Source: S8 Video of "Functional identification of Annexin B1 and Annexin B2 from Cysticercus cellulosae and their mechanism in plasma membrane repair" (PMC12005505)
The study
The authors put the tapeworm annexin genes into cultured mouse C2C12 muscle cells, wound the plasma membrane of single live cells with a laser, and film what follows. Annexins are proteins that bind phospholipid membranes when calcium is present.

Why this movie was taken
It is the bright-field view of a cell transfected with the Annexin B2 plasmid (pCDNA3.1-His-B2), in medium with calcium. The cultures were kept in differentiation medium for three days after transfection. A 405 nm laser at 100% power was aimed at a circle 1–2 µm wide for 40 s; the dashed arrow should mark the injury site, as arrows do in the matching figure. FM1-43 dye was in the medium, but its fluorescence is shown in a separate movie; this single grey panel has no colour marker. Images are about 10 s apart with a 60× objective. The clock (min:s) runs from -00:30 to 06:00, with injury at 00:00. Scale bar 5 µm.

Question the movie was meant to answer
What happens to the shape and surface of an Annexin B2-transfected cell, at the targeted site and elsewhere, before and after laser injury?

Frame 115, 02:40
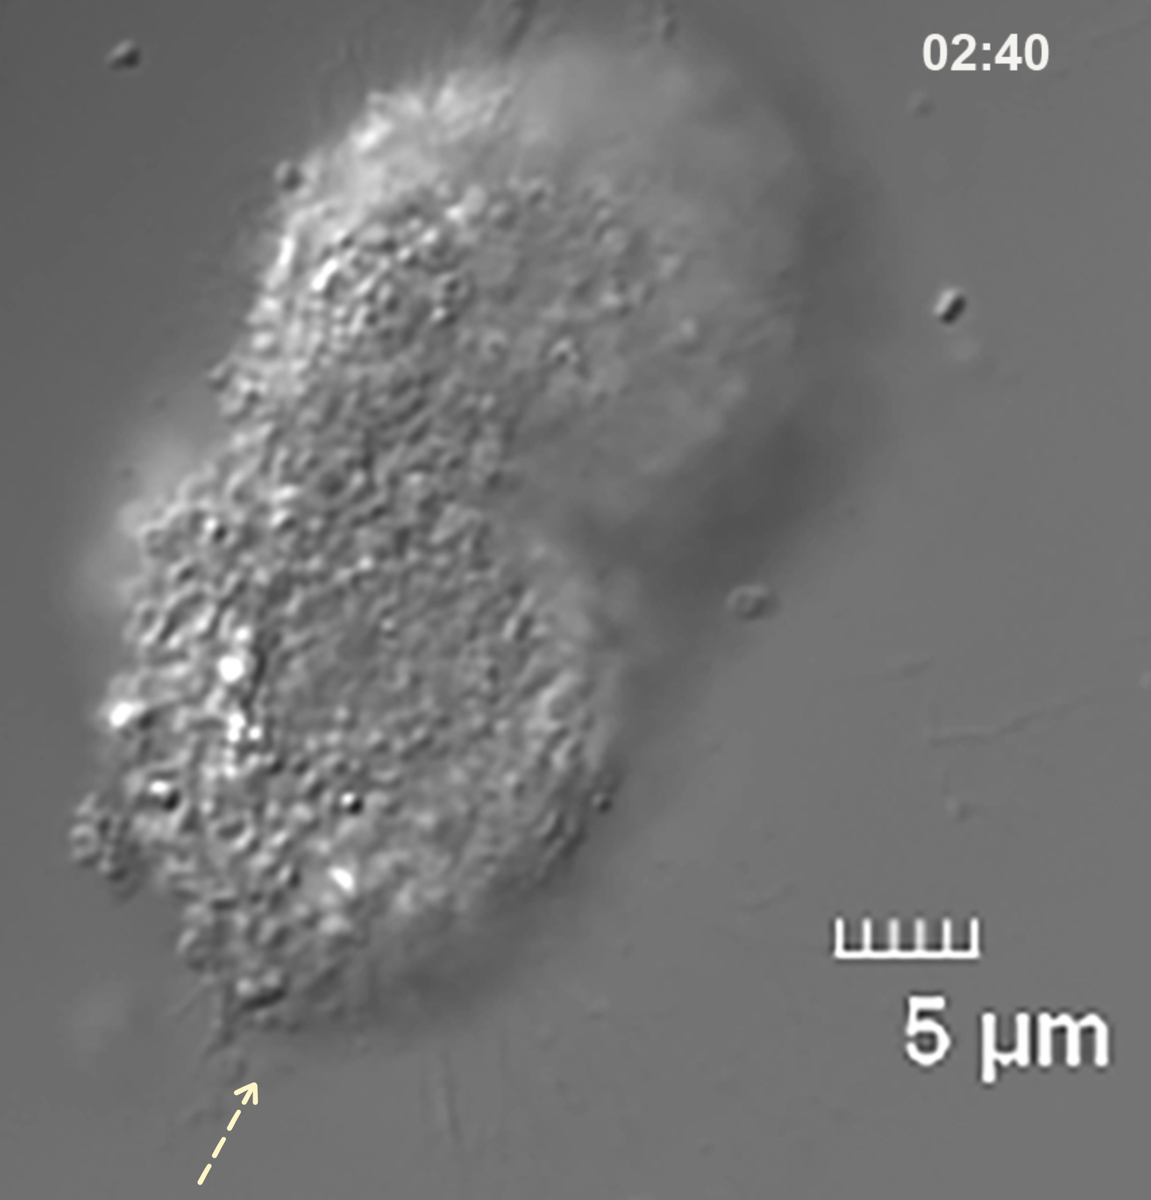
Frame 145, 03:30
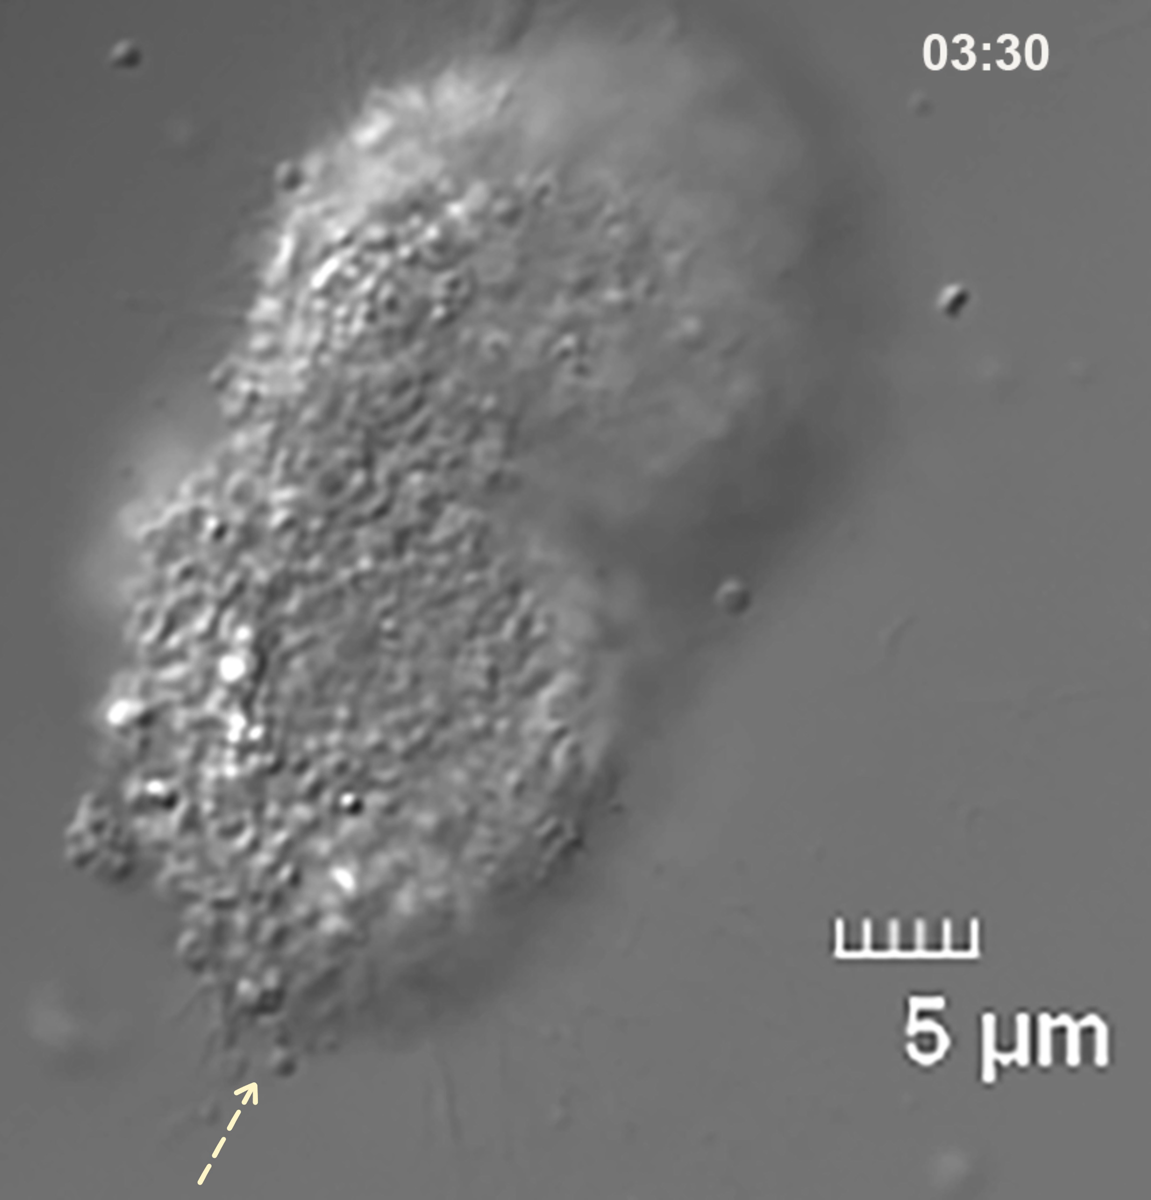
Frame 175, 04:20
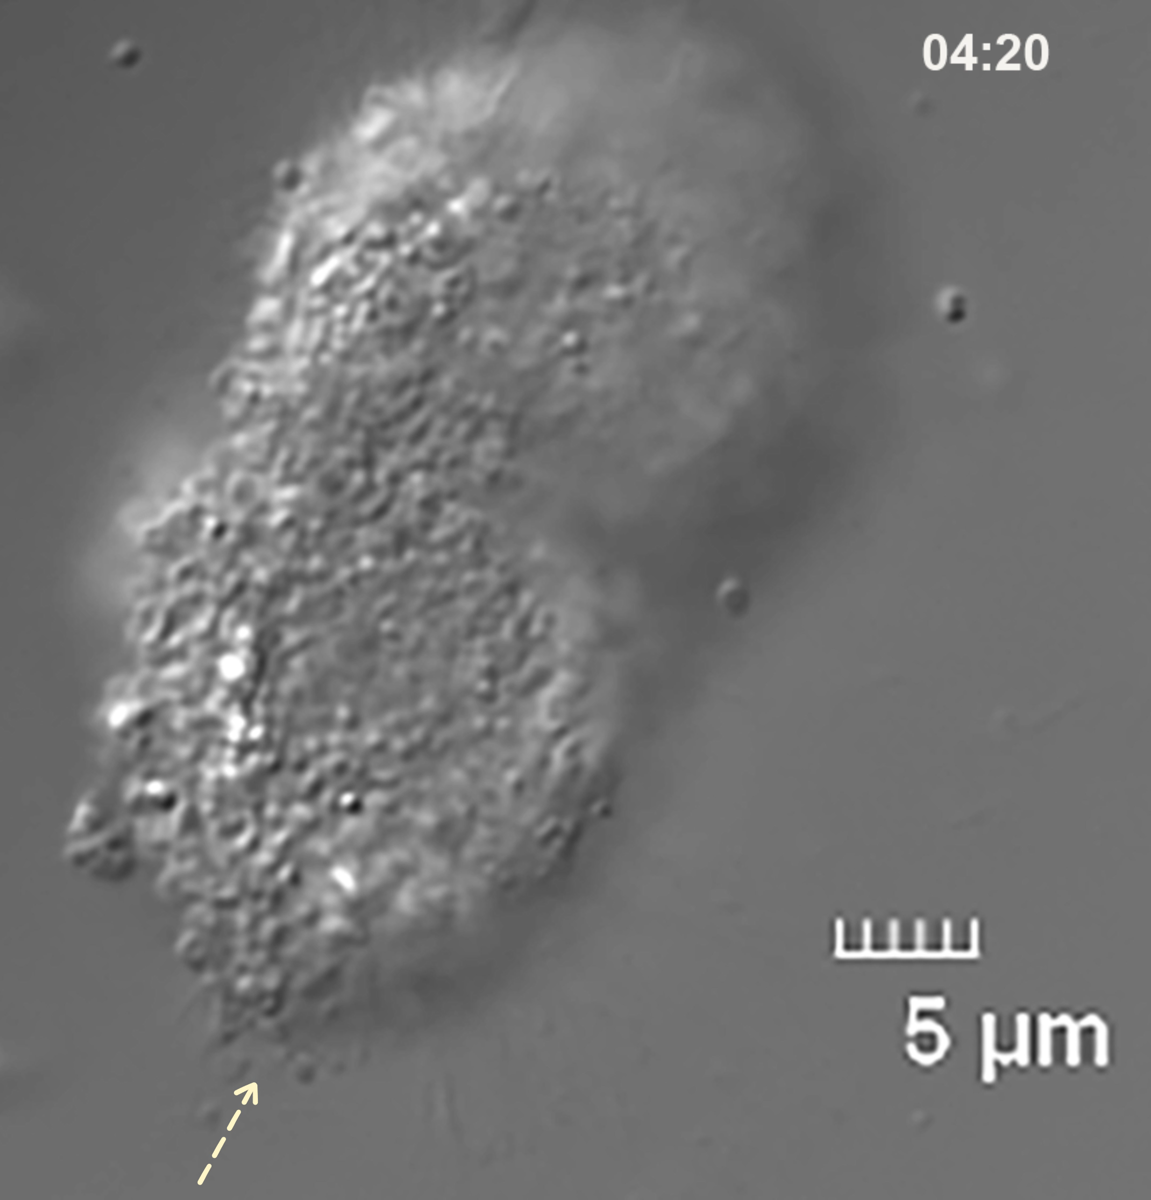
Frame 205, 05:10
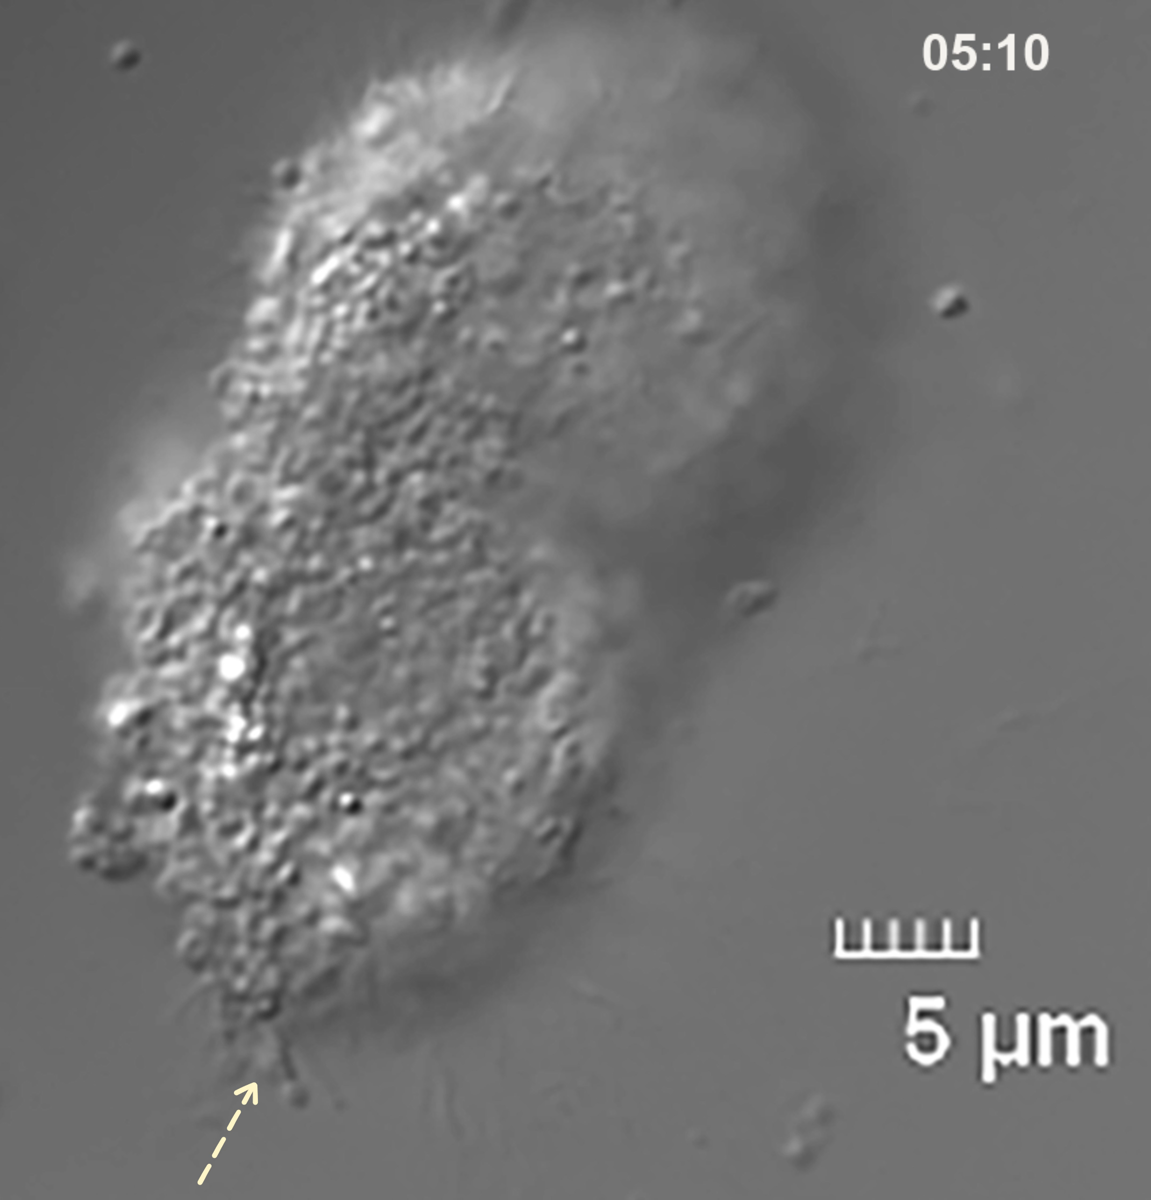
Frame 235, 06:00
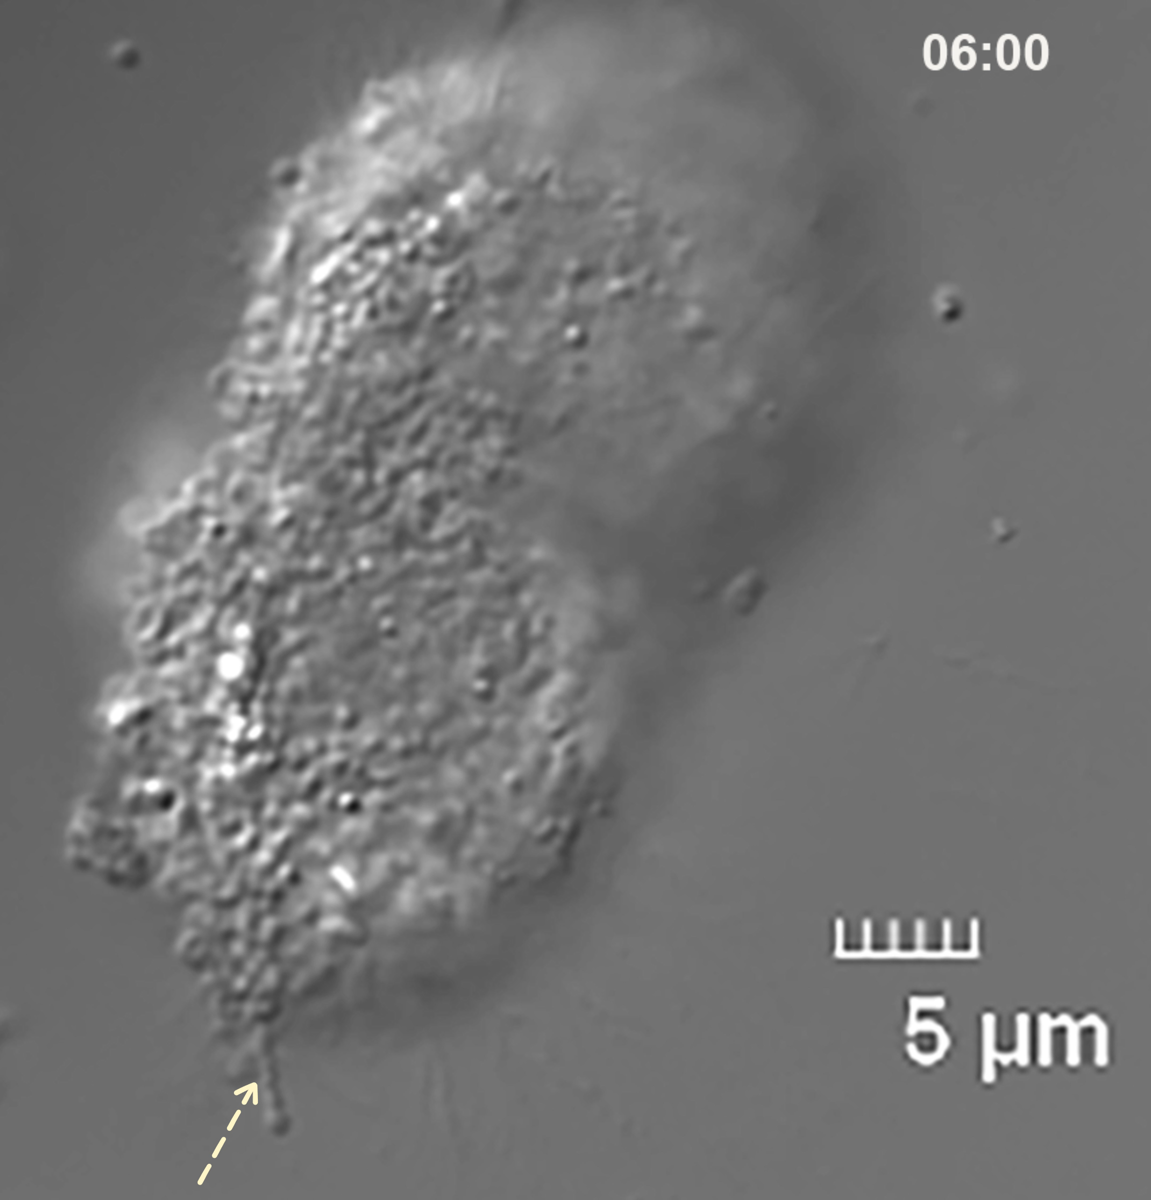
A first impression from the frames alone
A flexible, bulb-ended process grows from the wound minutes after injury. Seen: small beads lie outside the tip from about 02:40, a round end sits beyond it from 03:20, a strand joins it at times from 04:40, and at 06:00 a clear thin stalk with a beaded end extends past the arrow. It grows, swings sideways and does not inflate. Known: filopodia grow at about this pace, and membrane filaments have been described at laser wounds in human muscle cells. Inference: it may be a repair-related membrane filament, a filopodium triggered by local calcium, or a tether pulled by drifting material. The delay of over two minutes argues against simple outflow at the moment of wounding.

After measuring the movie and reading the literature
Beaded membrane threads grow from a laser wound
In one filmed muscle cell carrying a tapeworm annexin gene, floppy threads with round ends grew to about 4 µm from the laser-wounded tip starting some three minutes after injury, which fits the membrane 'filaments' that the source paper and an earlier paper already mention at laser wounds.

No label, inhibitor, mock irradiation or filmed vector control exists, so the nature and cause of this process cannot be tested here. What follows is one cell.

A C2C12 cell transfected with tapeworm Annexin B2 is wounded at its lower tip. Before injury the tip carries fine straight fibres. At 00:00 its outline changes and the fibres fade. About two and a half minutes later a knob buds below a bright granule at the tip; by 03:20-03:30 a round bead lies outside the cell, and by 06:00 it ends a continuous beaded stalk.

The first reader's observation holds. The bead moves from 1.63 to 4.30 µm from the base between 180 and 360 s, at 0.82 µm/min and nearly linearly (R2 0.98). Stalk contrast is above background, so this is not a passing particle. The thread swings through about 40 degrees. The reader missed that at least two, probably three, threads are present at 310-350 s.

Its base lies at the granule that becomes the brightest FM1-43 spot near the wound. The thread itself shows no FM1-43, which counts against a match with published FM1-43-stained filaments, though intact membrane is dark too at this setting.

No growing thread appears in 6 of 6 unwounded edge windows of this cell. Against specificity, mobile beads without stalks sit in 2 of the 6, and one moves more than the tip does. In the other bright-field movies, the B1 cell has short static fuzz at its wound and the two untransfected cells have nothing alike: 0 of 3 repeat. Nothing ties the thread to Annexin B2.

The best reading is a flexible membrane filament or tubule extruded at a heavily irradiated wound (inferred, about 60%). A filopodium is the main rival (about 25%): the rate suits it; the floppiness, beading and bulbs less so. Nothing shows that the thread helps seal the wound.

The paper has largely said this. Its Discussion states that the membrane appeared to extend 'filaments' in Fig 6A and 6B and takes them for elongated, folded sarcolemma; the 360 s panel of Fig 6B shows this very process. Fig 7 plots only dye intensity. PMC7409186, opened, had already described membrane filaments at laser wounds in human muscle cells and after strong irradiation. What remains new is a time course in one cell, so interest is low.

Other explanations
1. Filopodia or regrowth of fibres lost at wounding, about 25%. For: 0.82 µm/min is a normal filopodial rate (established knowledge), growth is linear, and fine fibres stood at this tip before injury. Against: bulbous ends, beading and wide swings in 10 s are unusual for a 4 µm actin bundle, though a pivoting base could do this. Needs an actin label; cannot be run.
2. Tethers or old retraction fibres carrying debris, moved by flow, about 12%. For: particles drift by, and mobile round beads sit in 2 of 6 unwounded windows. Against: those neither grow nor show a stalk; this one lengthens steadily over 3 min.
3. Passing particle or focus artefact, about 3%. There is a focus or shape jump at 00:00, but image-to-image change after 02:30 is small and steady and the stalk is continuous at 360 s.
4. Ordinary inflating bleb: unlikely, since the bead stays small while the stalk lengthens. Bubbles of that kind are seen in S2.

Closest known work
Nearest: PMC7409186 (opened, passages): laser-wounded human myotubes show a tangle of membrane filaments outside the wound, AnxA6-positive, thought to be extensions of the sarcolemma; FM1-43-stained filaments were 'randomly observed', with a video of filaments emerging from murine perivascular cells after powerful irradiation. Same: laser wound, outward filaments, strong dose. Differs: other cells, FM1-43-positive; the passages read give no growth rate or end beads.
PMC12005505 (source, opened): states that filaments extend from the plasma membrane in Fig 6A-B; same cell and event, without dynamics.
PMC8877144 (opened, passages): ANXA4 and ANXA6 lie on a structure that protrudes from the damaged myotube. Differs: tagged human annexins, no growing bead-ended thread in the passages.
PMC6636100 (title and opening only): actin at laser wounds in HeLa cells; relevant to the filopodium rival.
Left as new: only the time course (onset about 2.5-3 min, 0.8 µm/min, several threads) in one cell.

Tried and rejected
Passing particle: rejected by the continuous stalk and steady lengthening. Square-root growth: fits worse than a straight line, but the range is too short to exclude it. FM1-43 label on the thread: none, and the test is insensitive. Same process at other wounds: not found in S2 and S4, only short fuzz in S6. Edge motion as a wound-specific score: failed, since a mobile bead at an unwounded edge scores higher than the tip. A pre-existing process on the unwounded side of the S6 cell rounds into a ring instead of growing.

